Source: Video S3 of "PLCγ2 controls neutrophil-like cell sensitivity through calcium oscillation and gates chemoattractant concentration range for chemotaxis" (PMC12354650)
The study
The authors use human HL60 cells differentiated into neutrophil-like cells, compare control cells (CTL) with cells stably knocked down for the phospholipase PLCγ2 (plcg2kd, about 90% knockdown), and test calcium signalling, Ras signalling and chemotaxis.

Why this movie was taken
It is the lowest of three doses (10, 1 and 0.1 nM) of the chemoattractant fMLP in the calcium experiments. Top row CTL, bottom row plcg2kd. Columns appear to be, left to right: Fluo-4 (green, calcium indicator, brighter when cytosolic calcium rises), Alexa 633 (red, dye mixed with the fMLP to show when the stimulus arrives), transmitted light, and merge. Live confocal imaging on fibronectin-coated glass; fMLP added at the beginning. Clock in minutes, 0 to 1.000 min, 31 frames, about 2 s apart. Printed scale bars 20 µm; they differ in length, so the rows are at different magnification.

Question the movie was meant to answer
Does calcium change in individual cells around addition of 0.1 nM fMLP, when and in which cells, and do the two rows differ?

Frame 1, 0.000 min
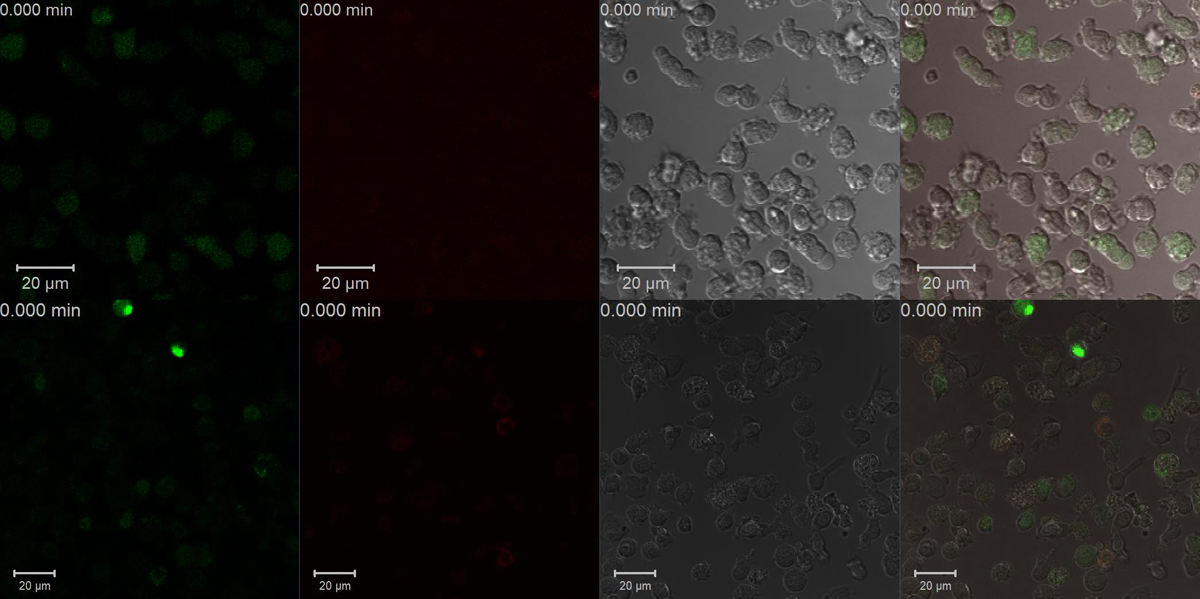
These are human HL60 cells differentiated into neutrophil-like cells, which detect the bacterial-type peptide fMLP through Gi-coupled formyl peptide receptors. In neutrophils generally, the released Gβγ activates PLCβ, and phospholipases cleave PIP2 into diacylglycerol and IP3. IP3 opens calcium channels in the ER, and store depletion then draws in calcium from outside. PLCγ2 is classically activated through tyrosine kinases, so the knockdown tests whether it also shapes this GPCR response. At 0.1 nM, probably only a small fraction of receptors will be occupied, so a response may depend on each cell's sensitivity and resting activity.

Most cells in both populations now appear to be near resting calcium, with weak, uneven Fluo-4 that also reflects dye loading and focal height. Many control cells are ruffled and some are elongated, so part of the population is already polarised or spread before any visible stimulus. Two knockdown cells are intensely bright, with the signal concentrated in a compact region; they are probably damaged or calcium-overloaded, though spontaneous activity is possible. Alexa 633 shows no clear rise in the medium. Its faint signal on some knockdown cells may be autofluorescence or bound dye, so it does not establish fMLP arrival. Raw brightness cannot be compared between rows; each cell's change over time is the useful measure.

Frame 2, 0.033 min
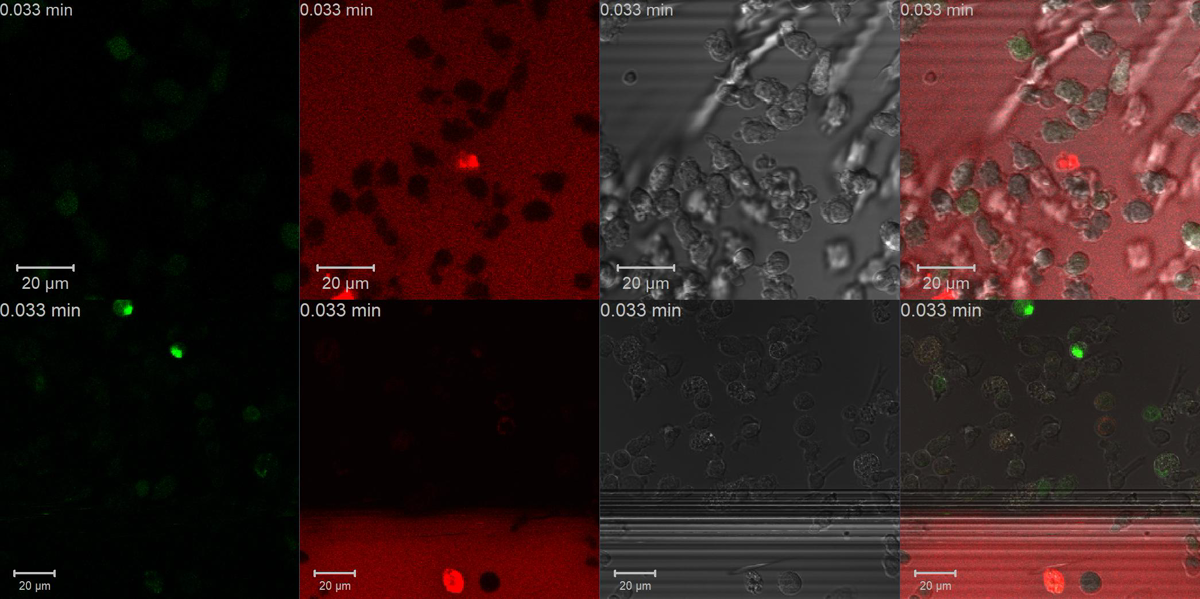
The stimulus has now reached the control cells, and Alexa 633 fills the medium around them. Most exclude the dye and stand out as dark silhouettes, so their plasma membranes are intact and fMLP can act only through surface receptors. A few cells are brighter than the medium; they probably had leaky membranes and bound dye inside, so their Fluo-4 signal should not count as receptor signalling.

The knockdown population received fMLP partway through this scan. If lines were collected from top to bottom, the sharp dye boundary marks arrival time rather than a diffusion front. The two intensely bright knockdown cells lie in the part scanned before arrival, so their high calcium preceded the stimulus.

Neither population shows a clear calcium rise yet. Control Fluo-4 looks weaker, but the inflow has moved and blurred cells, so this is probably lost focus or position rather than falling calcium. IP3 production and store release probably need more time.

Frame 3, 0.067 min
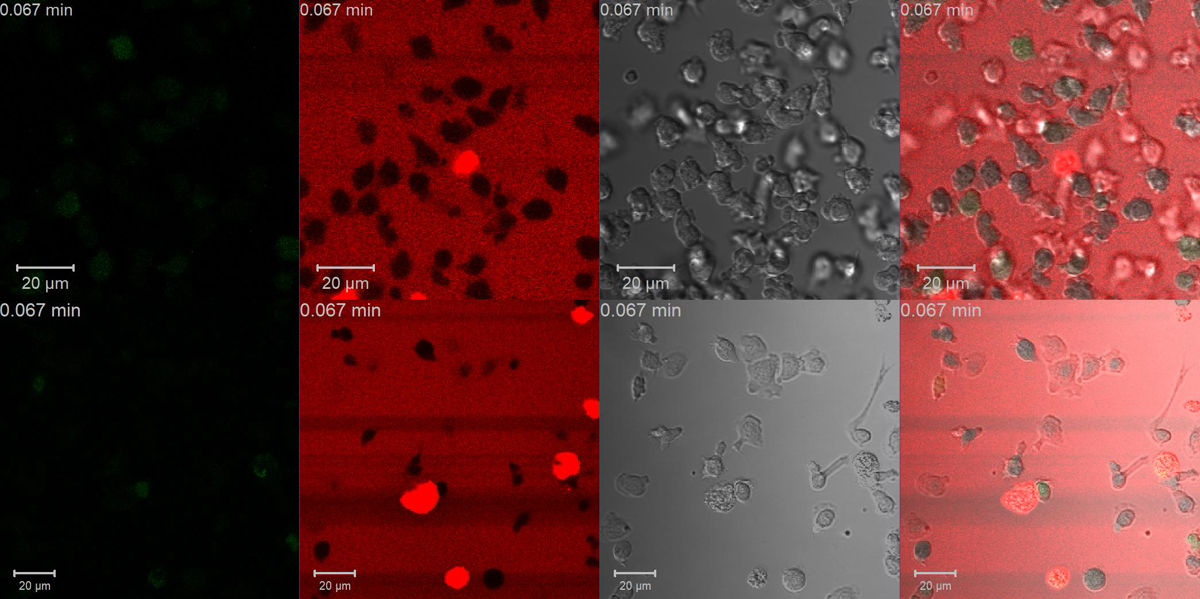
The knockdown cells are now fully bathed in stimulus, but neither population has mounted a visible calcium response: Fluo-4 stays dim and patchy in the cells that can be followed. In the companion 10 nM movie, control cells have already brightened widely one frame after the dye arrives, so the silence here already points to weaker signalling at 0.1 nM, although slower responses remain possible. The two intensely bright knockdown cells are no longer in view. Several rounded, granular neighbours vanished with them, so the inflow probably swept them off the fibronectin. Their loss should not be read as calcium recovery.

The knockdown cells that remain include flattened, ruffled cells and cells with long processes, shapes present before fMLP, so PLCγ2 loss does not prevent adhesion or spreading. The thinnest exclude Alexa 633 poorly, probably because the optical section includes medium around them.

Several granular knockdown cells have filled with dye, the largest within one frame, while its attached neighbour excludes the dye and keeps modest Fluo-4. The filled cells were probably already leaky or dying, and the largest one's faint speckle before dye arrived supports autofluorescence. They are a possible source of ATP and other contents for the intact cells beside them.

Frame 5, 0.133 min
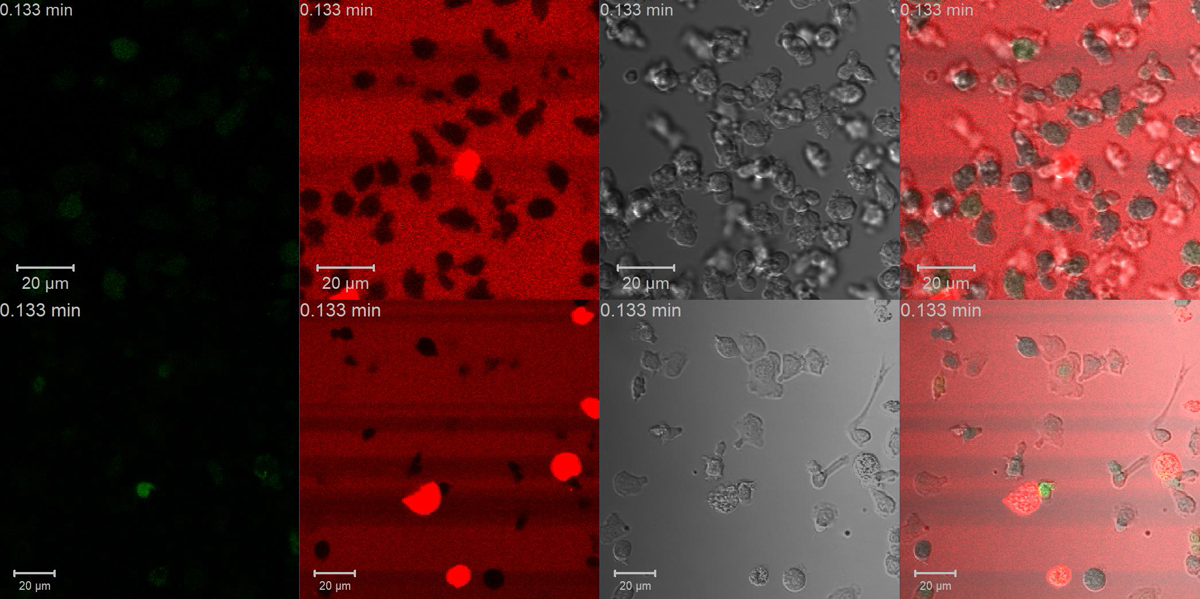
A minority of PLCγ2-knockdown cells now raise their cytosolic calcium almost together, starting at 0.100 min, about 2–4 s after fMLP reached them. The intact cell touching the large dye-filled cell brightens about threefold in Fluo-4 and is still bright at 0.133 min. A flattened cell in the upper cluster gains a central signal, faint at 0.100 min and stronger at 0.133 min. A cell with a process, near the dye-filled cell on the right, and an intact cell touching that dye-filled cell also gain weak signals at 0.100 min. The process cell's dye-excluding silhouette does not change, so focus does not explain its gain. Most other attached knockdown cells stay dim.

The shared onset and short delay fit receptor-driven IP3 production and store release in the most sensitive cells, through PLCβ or residual PLCγ2. The inflow itself could also trigger calcium entry. Three of the four cells touch or lie near dye-filled cells, and ATP from necrotic cells can act on neutrophil P2Y2 receptors [PMC11201259]. The flattened cell has no dye-filled neighbour, so leakage explains it less well.

No control cell shows a convincing rise, and those that can be followed keep nearly constant Fluo-4 while others are still shifting after the inflow. The knockdown cells are therefore not silent, but a few cells in one field do not rank the populations.

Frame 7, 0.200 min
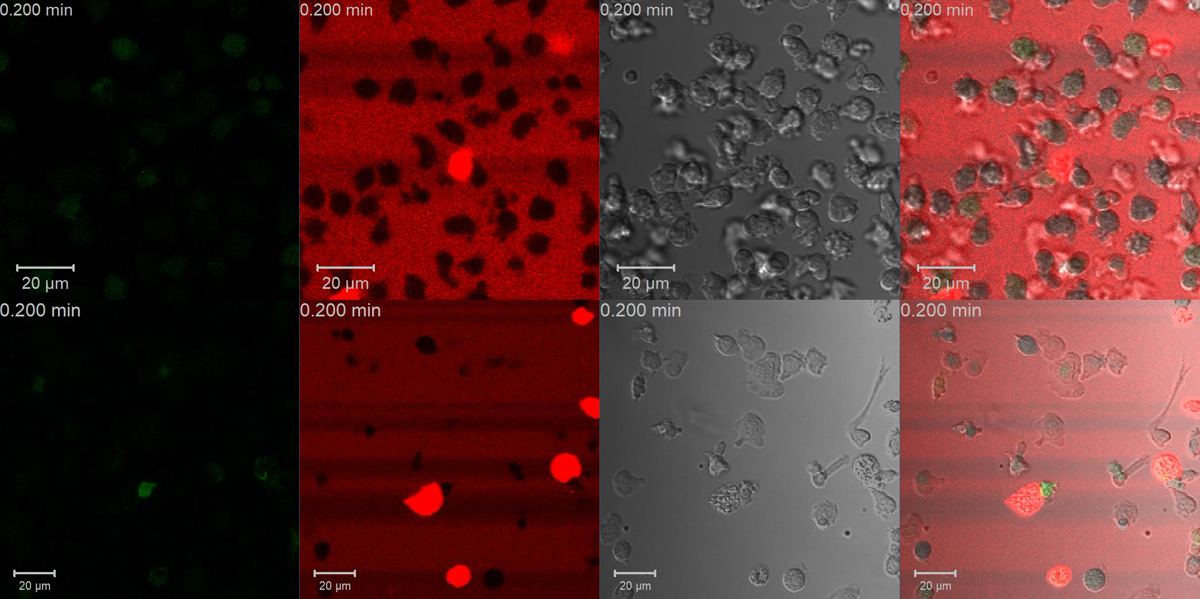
The early calcium rise in the knockdown population stays confined to a minority of cells and is already near or past its peak. The flattened upper-cluster cell peaks at about 0.167 min, and the cell with a process at 0.167–0.200 min. The cell beside the large leaky neighbour has begun to dim by 0.200 min, while the weak signal in the intact cell touching the right-hand dye-filled cell is held. Signals that last several frames in four cells are not flicker. The process cell keeps the same dye-excluding silhouette throughout, so its rise reports calcium rather than movement into focus.

A small, shared event of this kind fits weak fMLP signalling in which IP3 crosses the release threshold in only some cells. Flow or ATP from the dye-filled cells remains possible. At 10 nM, the companion movie shows control cells brightening widely within one or two frames of dye arrival, so the 0.1 nM response is much weaker and sparser.

Control cells still show no such event. Those that can be followed through this interval hold their Fluo-4 nearly constant. An upper cell gains Fluo-4 as its dye-excluding silhouette comes into the section, so focus explains it better than calcium. A dye-filled cell appears nearby, probably drifting in already leaky.

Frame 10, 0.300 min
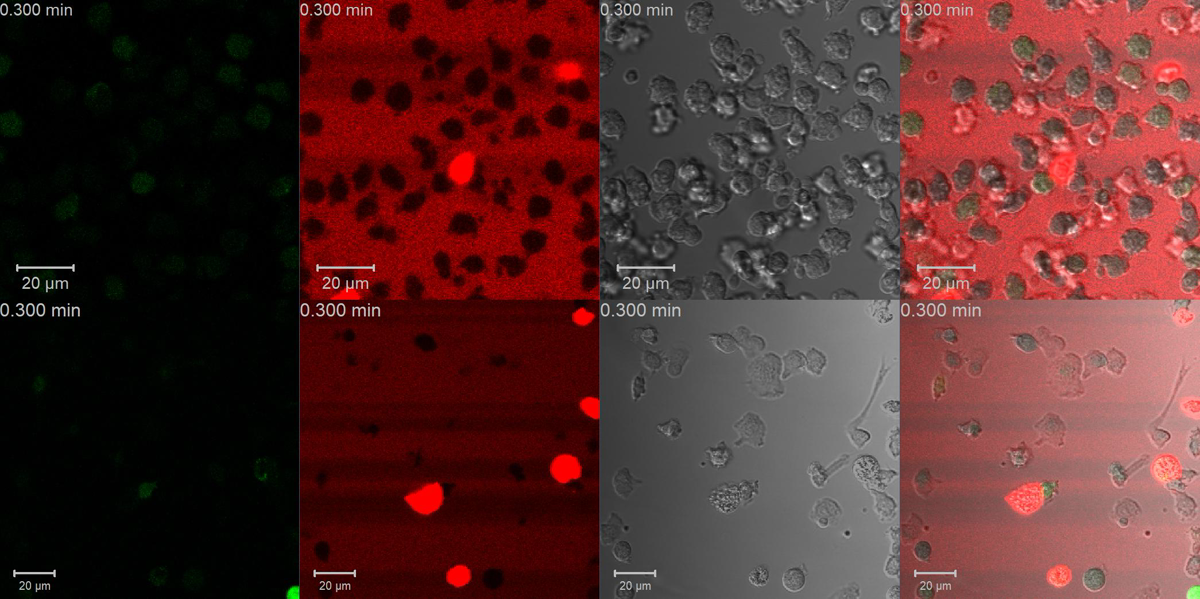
The early knockdown responders are now lowering their calcium. The cell beside the large leaky neighbour dims, mostly after 0.233 min, and by 0.300 min has lost about four-fifths of its rise while staying attached and still largely excluding Alexa 633. The flattened cell, the cell with a process and the cell touching the right-hand dye-filled cell dim over the same interval. The process cell's silhouette is unchanged, so its fall reports calcium clearance rather than lost focus. SERCA and plasma-membrane pumps are probably outpacing release and entry. Transients of roughly 10 s ending together fit a brief receptor or ATP stimulus better than progressive overload from damage.

A rounded, dye-excluding cell beside another dye-filled cell at the lower edge gains a weak signal from 0.233 min that reaches its highest level at 0.300 min, with a steady silhouette. It may be a late, small response.

A very bright knockdown cell appears at the lower right edge. It is probably drifting in with calcium already high, so its rise cannot be timed.

Among control cells, one touching the dye-filled cell has gained Fluo-4 since 0.167 min, first as a small spot and then as a full round outline. This suggests settling into the section, though a modest calcium rise is possible. The other controls show no shared rise.

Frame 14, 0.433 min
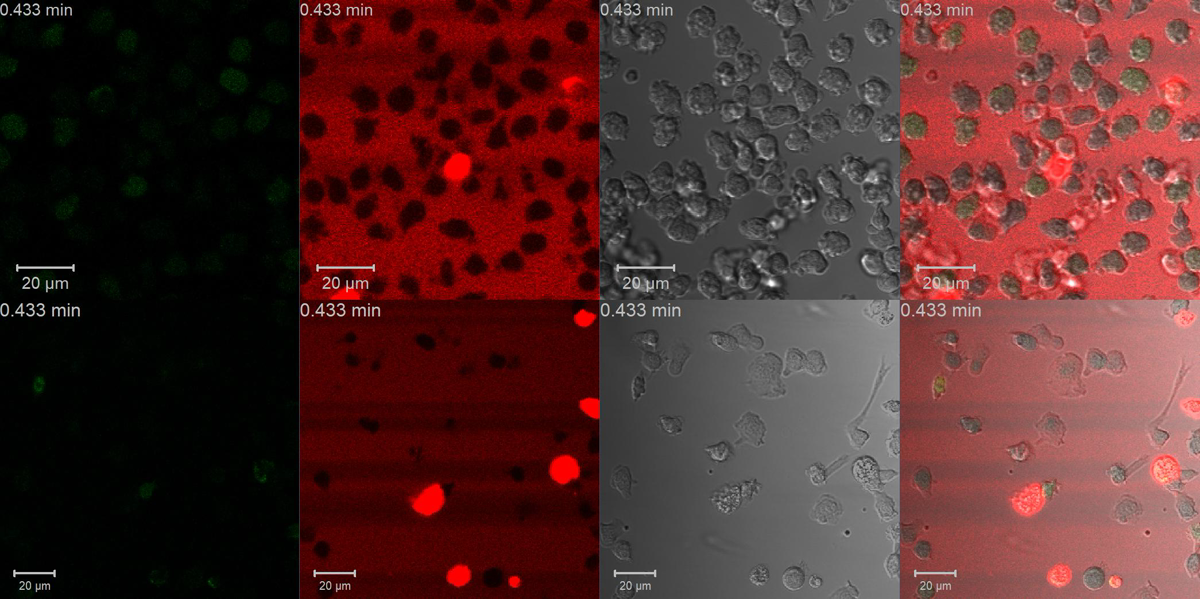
The early knockdown transients have ended. The cell beside the large leaky neighbour is back at its pre-rise Fluo-4 by 0.367 min and stays there at 0.433 min, still appearing to exclude dye. The cell with a process is also at its starting level with its silhouette unchanged, and the lower-edge cell has lost its brief gain. Recovery in separate cells supports pumping of calcium back into stores and out of the cell, without indicator loss.

A small ruffled knockdown cell at the left edge brightens at 0.433 min, but the onset is uncertain. It was already brighter than most attached neighbours before fMLP and held that level to 0.333 min. It then disappeared at 0.367–0.400 min as upper-cluster silhouettes faded too, so the section had moved off these cells. At 0.433 min the silhouettes start to return and this cell reappears at about twice its earlier level. Part or all of the gain may be refocusing.

In the control population, the field brightens slowly because more dye-excluding cells enter the section; signal per cell hardly changes. An upper-right cell gains Fluo-4 from about 0.300 min while its silhouette fills out. A small, slow calcium rise in a few cells remains possible.

The very bright cell at the lower edge has left the field, so its loss is not recovery, and a small dye-filled cell or fragment has drifted in.

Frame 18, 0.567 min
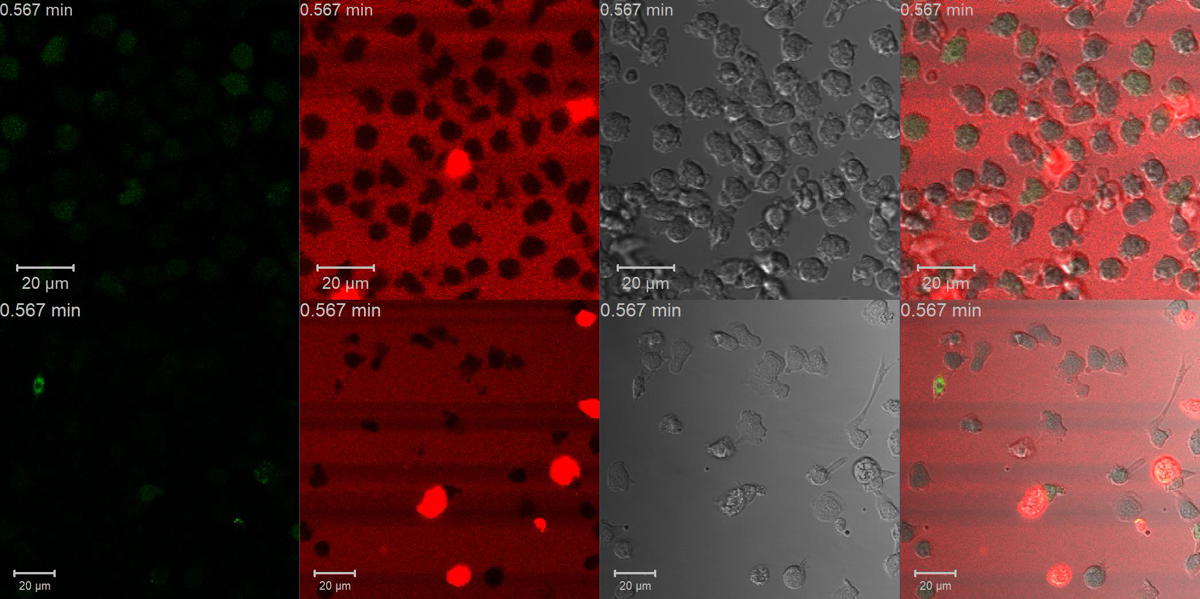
The ruffled PLCγ2-knockdown cell at the left edge now gives a strong Fluo-4 signal: it brightens further at 0.467 and 0.500 min, then holds at more than four times its level before the focus loss, with a darker centre. It may have raised its calcium late, through slow IP3 build-up with store release and calcium entry, or spontaneously. The movie cannot separate this cleanly from focus. Silhouettes of the spread upper-cluster cells fill out over the same three frames, and their faint Fluo-4 also rises from near background. The bright cell casts almost no dye-excluding silhouette, so the section may only graze it, and a change in height could alter its signal strongly. Its larger gain and steady plateau still make higher calcium probable.

It has not filled with Alexa 633, which argues against gross membrane rupture. A dye-filled fragment drifts past only after the brightening began, though earlier release of ATP from it cannot be excluded.

The large flattened knockdown cell, whose early transient has ended, becomes narrower and more irregular without a new calcium rise, so local cytoskeletal remodelling can probably proceed at low calcium. The cell beside the leaky neighbour remains at its pre-rise level.

Control cells keep modest, uneven Fluo-4 with small, unsynchronised changes as their outlines shift. One late bright cell does not show that the knockdown population is more sensitive.

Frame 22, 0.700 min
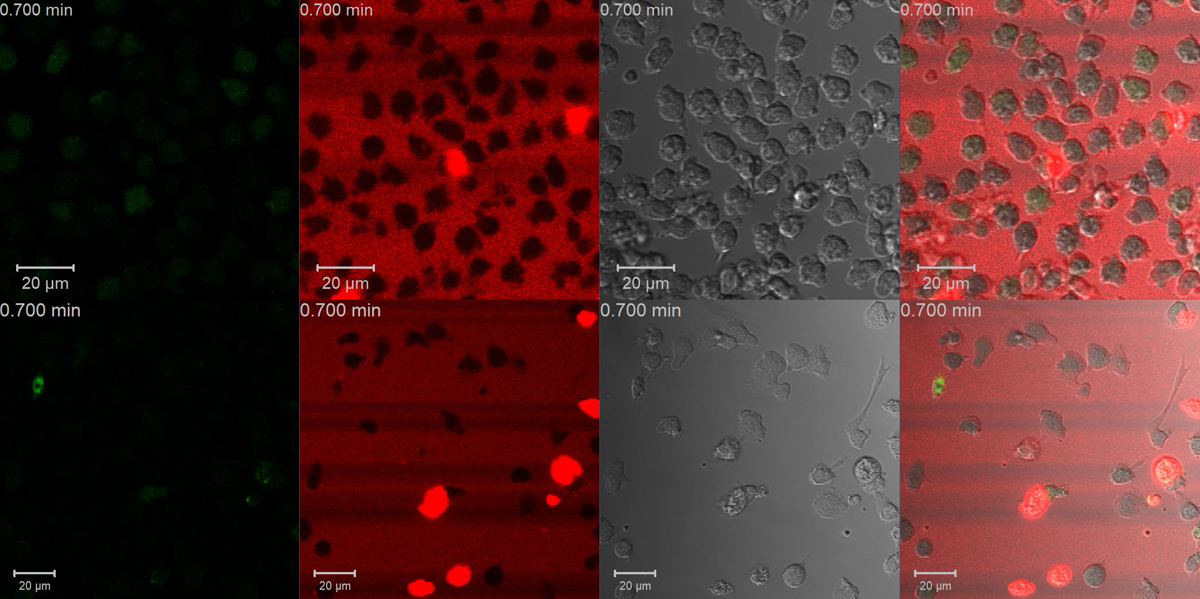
The knockdown cell at the left edge holds its strong Fluo-4 through 0.700 min, about 16 s after it reappeared brighter, without filling with Alexa 633. Focus confounded its onset, but neighbouring silhouettes have since been fairly steady, so the plateau probably reports calcium that stays high. IP3-driven store release alone usually decays as pumps clear calcium, so such a plateau would need continued entry, perhaps store-operated, or slowed clearance. Its darker centre persists and may be a region of low indicator or a vacuole. Stress or early membrane damage could also hold calcium up, and no nearby cell joins it clearly.

A small Fluo-4 spot at the lower right moves with the dye-filled fragment, so it probably reports indicator or autofluorescence in debris, not a responding cell. Another dye-filled cell enters at the lower edge from 0.667 min.

Control cells still show only modest, unsynchronised Fluo-4. One in the lower half gains a little, but its shape and focus change too. Another draws out a tapered tail while staying dim, and knockdown cells also keep reshaping. About 40 s after fMLP arrived, both populations therefore remodel without a widespread calcium rise; whether fMLP drives this remodelling is unclear, since many cells were already ruffled.

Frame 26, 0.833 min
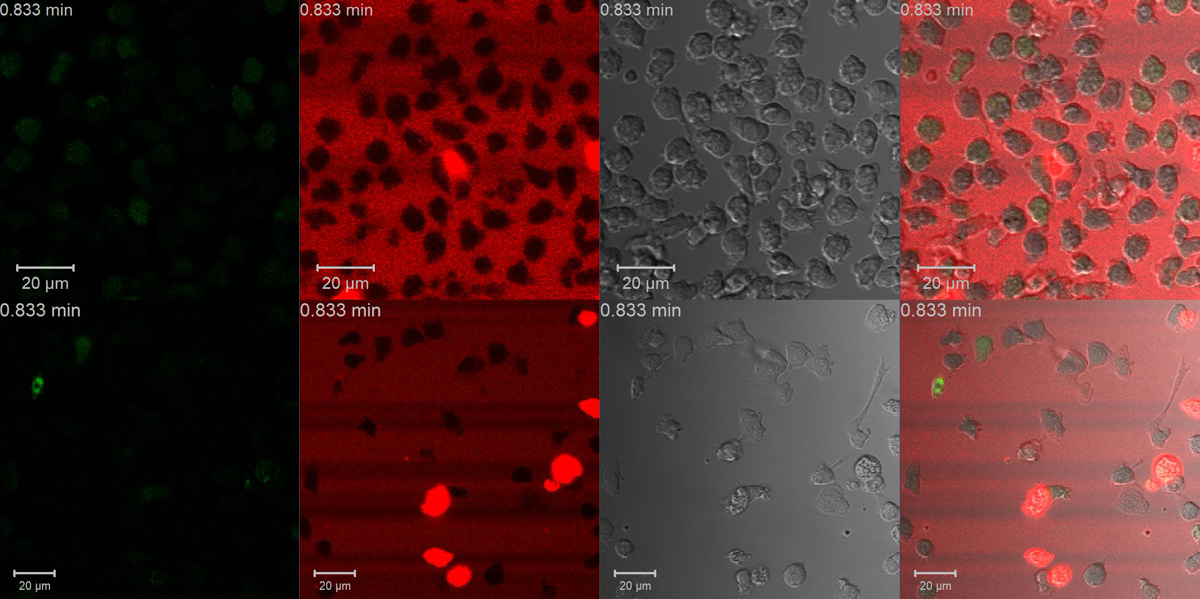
Another PLCγ2-knockdown cell now raises its calcium: an upper-cluster neighbour of the persistently bright cell gains a little Fluo-4 at 0.733 min, jumps at 0.767 min and holds about three times its 0.700 min level to 0.833 min. It still excludes Alexa 633 to the same degree, so neither gross leakage nor movement into focus explains the rise. Signal spread through much of the cell body and a step within about 2 s fit store release into the cytosol, perhaps IP3-driven. Coming more than 40 s after fMLP and alone, it is less easily tied to the stimulus than the brief, shared rise that began at 0.100 min. The cell lies close to the persistent one, so a released mediator such as ATP or LTB4 might link them. Cells just as close stay dim, however, and the lag exceeds 15 s, so independent onset is equally plausible.

The persistent cell remains bright. Its Alexa 633 silhouette is small and incomplete, so slight leakage cannot be excluded.

Control cells keep changing shape, with only modest, unsynchronised Fluo-4. About 48 s after fMLP arrived, clear calcium activity has been limited to individual knockdown cells, too few to establish a difference.

